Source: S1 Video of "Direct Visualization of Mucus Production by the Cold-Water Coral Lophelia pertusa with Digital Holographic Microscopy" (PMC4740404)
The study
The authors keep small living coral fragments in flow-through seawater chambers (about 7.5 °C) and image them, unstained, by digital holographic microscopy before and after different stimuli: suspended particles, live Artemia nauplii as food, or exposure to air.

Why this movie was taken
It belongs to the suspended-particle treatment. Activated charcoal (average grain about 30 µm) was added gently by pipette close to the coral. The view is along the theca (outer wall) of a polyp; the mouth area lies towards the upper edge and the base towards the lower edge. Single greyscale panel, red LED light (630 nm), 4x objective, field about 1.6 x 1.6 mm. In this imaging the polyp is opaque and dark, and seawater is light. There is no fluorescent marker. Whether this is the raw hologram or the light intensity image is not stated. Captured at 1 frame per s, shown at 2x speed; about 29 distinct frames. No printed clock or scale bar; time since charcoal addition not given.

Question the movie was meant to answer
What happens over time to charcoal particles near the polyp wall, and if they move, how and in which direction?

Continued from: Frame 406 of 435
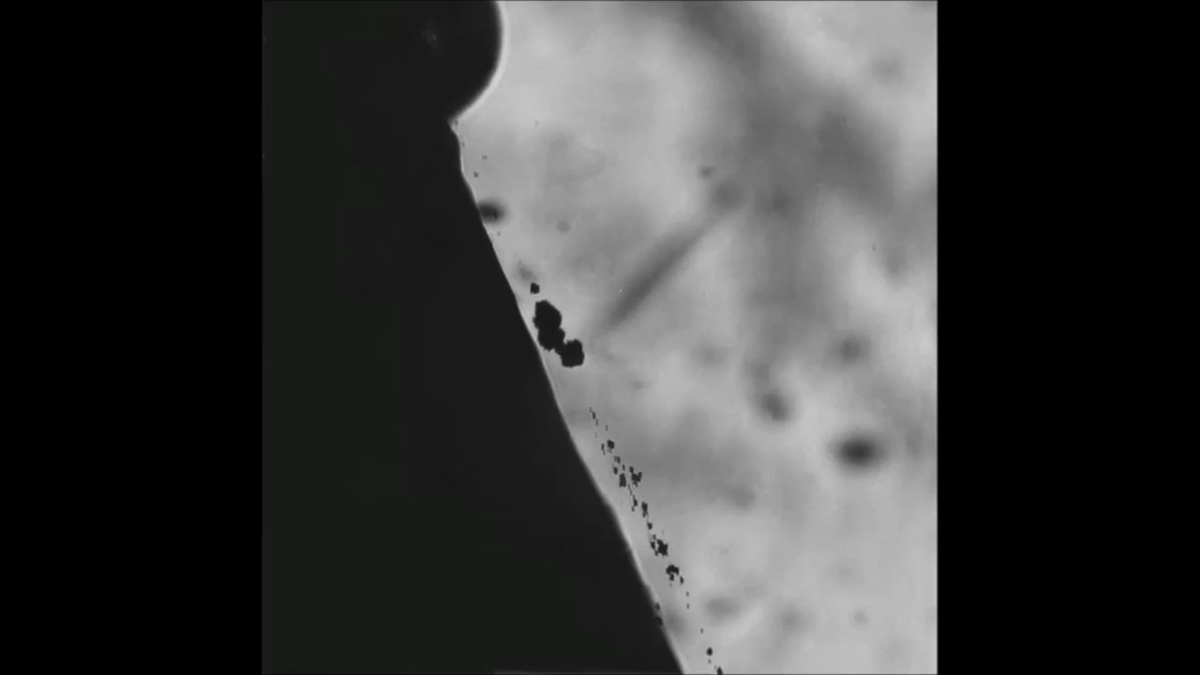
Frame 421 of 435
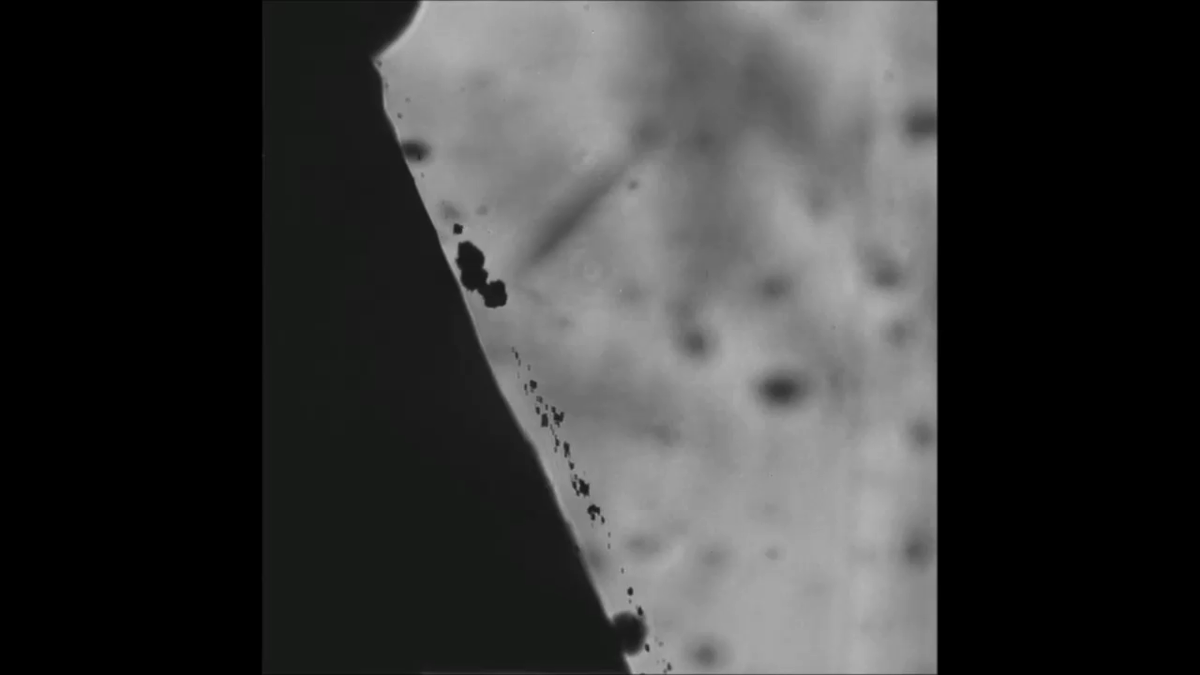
The polyp's charcoal strand stays nearly stalled, creeping baseward by only about 5–10 µm in this second. The field of view was moved: oral margin, theca and stationary background marks all jump together, so the large displacement is not polyp movement. Relative to the wall, the clump and the file keep their order and spacing, while small grains near the oral margin advance perhaps 10–15 µm. Loose grains in the water still appear to fall at 110 µm/s or more, so the strand remains held back while suspended charcoal drops, as mucus gripping the epidermis would explain.

The moved view uncovers more theca toward the base, where grains continue alongside and beyond a rounded, opaque body about 80 µm across. The file therefore extends farther down the theca, and no collection point is visible. The body was outside the previous view, so its arrival cannot be judged; it may be a charcoal aggregate or a projection of the polyp surface.

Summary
The *Lophelia* polyp carries charcoal down its outer wall as a cohesive strand, probably grains bound in transparent mucus over the theca's living tissue. The movie covers about 28 s of real time. At the start, a clump about 190 µm long and a file of grains already lay along the wall, most grains standing off it. By about 25 s (frame 376) the clump had moved roughly 300 µm toward the base, and by the end about 365 µm, averaging 13 µm/s. Free grains in the water moved far faster, mostly at about 70–180 µm/s.

The strand surged at about 7–8 s (frame 121), slowed by 10 s, crept until about 18 s, then surged repeatedly between about 21 and 26 s before nearly stalling. It kept its order and lengthened by only about 5% between clump and mid-file, as yielding mucus would. Small grains kept appearing near the oral margin, while the wall behind the clump stayed mostly bare. The oral body bulged, retracted, then rested as transport continued. Once focus sharpened, a fine thread could be seen between some grains; that it is mucus, and that cilia and tissue lie beneath, are inferred.

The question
Charcoal near the polyp wall moves along the theca from the oral side toward the base, mainly as a connected file, with a few grains moving independently. Its advance is slow and pulsed. The direction and manner are answered clearly: compare frames 1, 121, 211 and 376, where the wall stays fixed while the clump descends. In frame 421 the view was moved, so position must be judged against the oral margin.

The mechanism is answered only partly. Shared motion, preserved spacing and the thread favour a mucus strand, but gravity may also point baseward and cilia are unresolved. In the same study's movie of circling strings (S4), a charcoal string folds toward the wall and turns back toward the oral side, so near-polyp flow can carry such strings in more than one direction. Ciliary vortices are known at the surface of another coral, *Porites* (PMC7200650). Final shedding from the polyp is not shown, nor is when binding began.

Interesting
1. The strand moves in surges separated by near-stalls. Mucus may grip and slip, ciliary drive may vary, or near-wall flow may pulse: some loose grains quicken as surges begin near frames 106 and 376 and slow as they end, while others do not. I am confident of the pulses, not of their cause. Faster imaging with tracer beads in the water, repeated with cilia inhibited and with the polyp inverted, would separate flow, cilia and gravity.

2. Grains travel with their centres roughly 40–100 µm off the opaque edge, although the wall slopes beneath them and settling should bring them onto it. A transparent layer of mucus or tissue may hold them off. I am moderately sure, since projection could mislead. Phase reconstruction, fluorescent lectin staining or optical coherence tomography could measure it.

3. One grain nearer the wall first lags the strand, then from about 8 to 19 s keeps a nearly even 20–27 µm/s and overtakes it while the strand creeps at mostly 5–15 µm/s (about 90 µm in the 4 s before frame 211). A steadier layer, perhaps driven by cilia, may lie beneath the strand, though slow settling or a depth difference could explain this; my confidence is low. Three-dimensional holographic tracking, then mapping cilia and mucus cells on the same tissue, would test it.

